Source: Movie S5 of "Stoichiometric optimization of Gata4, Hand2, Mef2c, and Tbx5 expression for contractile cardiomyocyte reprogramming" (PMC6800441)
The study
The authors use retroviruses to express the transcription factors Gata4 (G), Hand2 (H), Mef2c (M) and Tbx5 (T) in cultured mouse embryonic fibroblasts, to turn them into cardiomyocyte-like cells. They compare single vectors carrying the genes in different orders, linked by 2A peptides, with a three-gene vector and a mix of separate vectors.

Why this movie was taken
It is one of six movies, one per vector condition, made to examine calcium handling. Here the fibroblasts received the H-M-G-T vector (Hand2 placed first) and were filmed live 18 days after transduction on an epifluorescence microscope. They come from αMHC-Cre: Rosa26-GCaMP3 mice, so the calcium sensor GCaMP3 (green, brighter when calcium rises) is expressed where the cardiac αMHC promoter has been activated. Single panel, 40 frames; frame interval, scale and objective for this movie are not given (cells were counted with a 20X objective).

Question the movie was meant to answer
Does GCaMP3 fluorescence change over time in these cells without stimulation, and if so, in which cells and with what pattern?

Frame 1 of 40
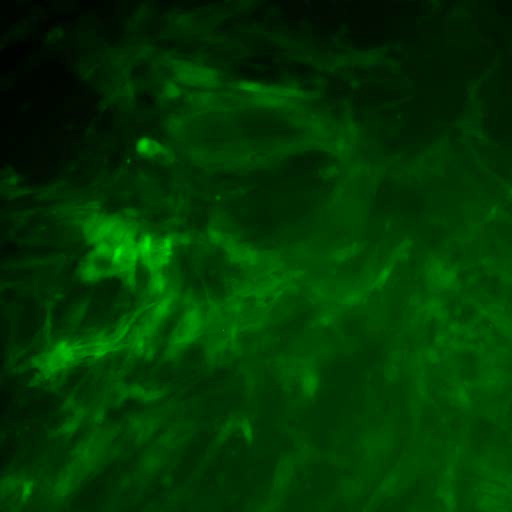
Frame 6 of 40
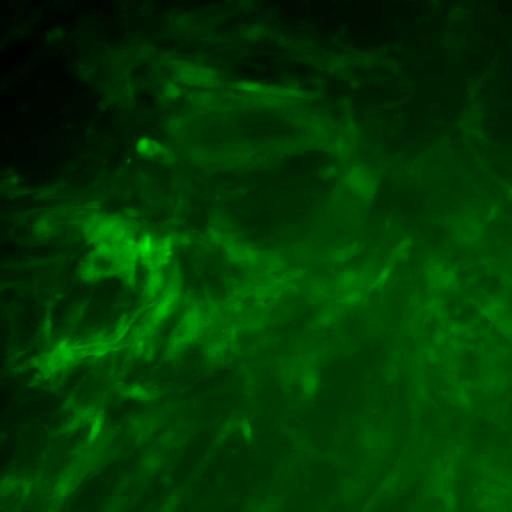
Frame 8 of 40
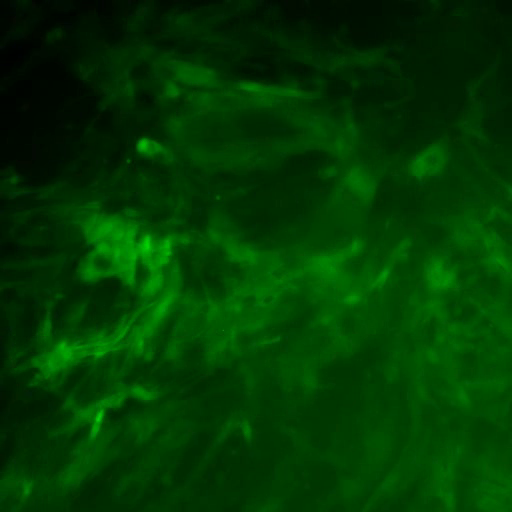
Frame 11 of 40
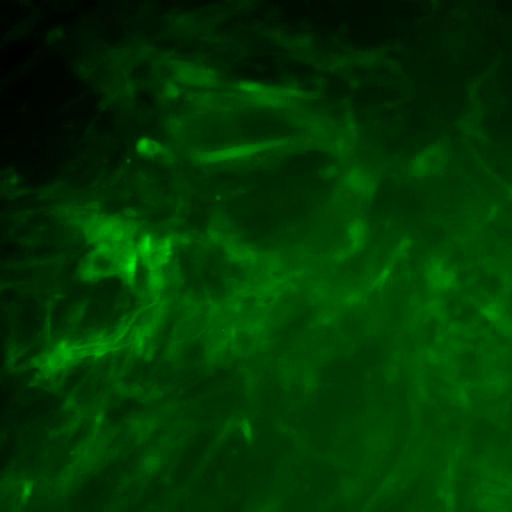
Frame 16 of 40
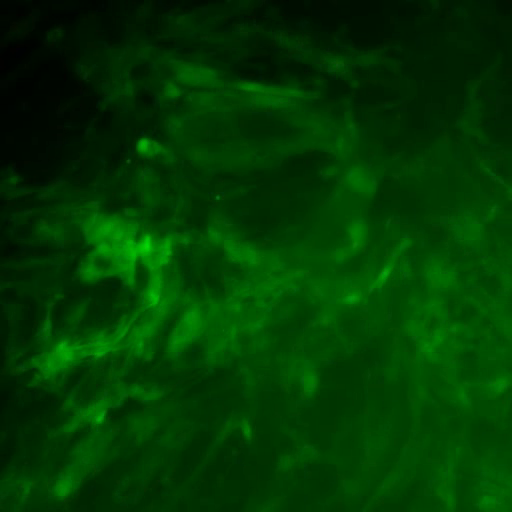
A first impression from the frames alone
Several nearby cells may share a hidden rhythm of about five frames, with offsets and skipped beats. Frames: the source flashes at 2, 7, 13, 18, 23, 27, 33 and 38. The irregular cell fills along its length at about 8, 12, 17, 28, 33 and 39. The oval cell is bright at 1, about 6, then 12, 16, 26, 36 and 39. The strand is raised at about 12, 17, 23, 28 and 33. If missing beats are allowed, the source and the irregular cell both average just over five frames per cycle and stay within about one frame of each other without obvious drift. The oval cell often comes one or two frames before the source. The notes judged coupling by same-frame firing, which would miss phase-lagged, intermittently conducted coupling. Inference: weak gap-junction or mechanical coupling, a diffusible signal such as ATP, or similar independent oscillators. Caution: one frame of tolerance covers most of a five-frame cycle, and there are exceptions (strand at 20, oval at 39, irregular cell silent near 22), so this may be coincidence.

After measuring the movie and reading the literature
One steady cell; no shared five-frame rhythm found
In this dish of fibroblasts being turned into heart-like cells, one spot flashes steadily about every five frames, but the neighbours that were said to follow it flash on other schedules and match it no better than chance, although a looser link could not be tested in only 40 frames.

The question was whether several nearby reprogrammed cells share a hidden rhythm of about five frames, with lags and skipped beats.

One limit comes first. With 8 source beats in 40 frames, a follower that keeps an exact lag would be detected in 54-86% of simulations, but one that jitters by a frame in only 4-10%. The loosest version of the idea is therefore untested, and so is every mechanism.

The source is real. It flashes at 8 of the 8 frames listed, with mean interval 5.14 and CV 0.13, and its spectral peak beats shuffled traces (p=0.003). Drift, repeated frames and background changes do not explain it.

The neighbours do not fit. They flash more often than was listed: the strand ten times, not five, and the middle of the irregular cell eleven times, not six. Their mean intervals are 3.3-4.1 frames and none has a significant period. None of 5 neighbour regions matches the source above chance, at any lag up to two frames; the nearest is the irregular cell's middle, 9 of 11, p=0.067. The listed events look phase-locked, but fuller lists do not. Sites near the source correlate with it no better than far ones. A distant S5 site also runs at about five frames and drifts against the source, so similar periods need no link.

The other movies give the control. Of near pairs round steady sites, 0 of 15 lock in S5, 1 of 44 in S1, 2 of 63 in S2, 9 of 34 in S4 and 2 of 3 in S6; S3 had no steady site. The test can therefore find linkage. Single fields cannot assign the difference to a vector.

Some results point the other way. Source and strand correlate weakly in the same frame (p=0.048), mostly through the unusual frame 33. S5 has a small field-wide lagged excess (p=0.023).

One other pair stands out. The irregular cell's upper arm and the strand, about 106 px apart, share 9 of 10 strand frames (3.0 expected, p=0.001). It was chosen after looking, weakens along the arm and is marginal after correction. It is same-frame and not five-frame, and a dim cell may bridge the two.

I conclude that the shared rhythm is not supported; separate oscillators are the simplest account (about 75%). The paper counts flashing cells and does not report timing. Synchronous groups at day 18 (PMC3935923) and dispersed single-cell intervals (PMC8178324) are already described.

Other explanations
1. Intermittent electrical coupling of neighbours to the source. Against: 0 of 5 regions, any lag to 2. Reported delays through one or two fibroblasts are about 1-11 ms, so a whole-frame lag would be slow if frames last near a second (inference). Untested: gap junctions. About 8%.
2. Diffusible signal or mechanical pull with a lag of a frame or so. For: small field-wide lagged excess in S5. Against: no fall-off with distance round the source. Mechanism untested. About 12%.
3. Same-frame linkage of a different pair, arm and strand. For: 9 of 10 strand frames, p=0.0011. Against: arm region picked after viewing seed maps; the hypergeometric value of 7e-6 becomes about 0.005 over 616 field pairs, and about 0.04 without frames 5 and 33; it drops to 0.05 uncorrected at the arm's far end. Its r (0.59) is below the field-wide null maximum of 0.70. A faint patch between them follows the arm (r=0.60) and strand (r=0.45) by about 1 count: too small for scattered light to explain flashes of tens of counts, but compatible with a dim connecting cell. An arm-oval r of 0.52 (p=0.0002) did not hold as events (3/9 shared, p=0.54). About 40% that the pair is truly linked.
4. Imaging artefact. Against: no drift, no repeated frames, flat background. Frame 33 is odd: 6.4% of pixels active, 0.5-4.1% elsewhere. Under 5%.

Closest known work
Nearest: PMC3935923 (passages opened). Same: calcium-reporter iCMs from mouse embryonic fibroblasts; its Movie S2 is titled groups of iCMs beating synchronously at day 18. Differs: whole groups in synchrony, not lagged or skipped beats. What would be left as new here is a selective pair (arm and strand) in an otherwise unlinked field, which is one unproven pair.
PMC4579788 (passages opened): Cx43 between iCMs, spontaneous calcium transients in single iCMs; a possible route, no phase analysis in the passages read.
PMC6482135 (passages opened): same group and reporter, flashing cells counted.
PMC8178324 (passages opened): isolated mouse cardiomyocytes have widely dispersed beat intervals (0.12-5.3 s), the ordinary basis of independent rhythms.
PMC3123623 (passages opened): cardiomyocytes joined by fibroblasts, ms delays, synchrony sometimes lost and regained.
PMC517946 (passages opened): two independent myocytes synchronise about 90 min after contact.
PMC6815967 (passages opened): nothing relevant found. PMC2919844 could not be opened.

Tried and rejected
Five-frame modulation in background: none significant. Lagged correlation against shifted and permuted traces: no source-neighbour pair passes with lags to 2 (p 0.23-0.73); one zero-lag value, source-strand, reaches p=0.048 and does not survive removal of frame 33. Reader's own event lists: look locked by phase, but circular shifts give p 0.15-0.48 and fuller lists remove it. Interval-shuffled event matching with lag scan: null. Near against far sites: null. Steady sites in all six movies: no excess in S5, S1 or S2, excess in S4 and S6. Scattered light for the arm-strand match: unlikely. Field-wide same-frame excess in S5: weak, near p=0.07-0.09, all pairs p=0.01-0.05.

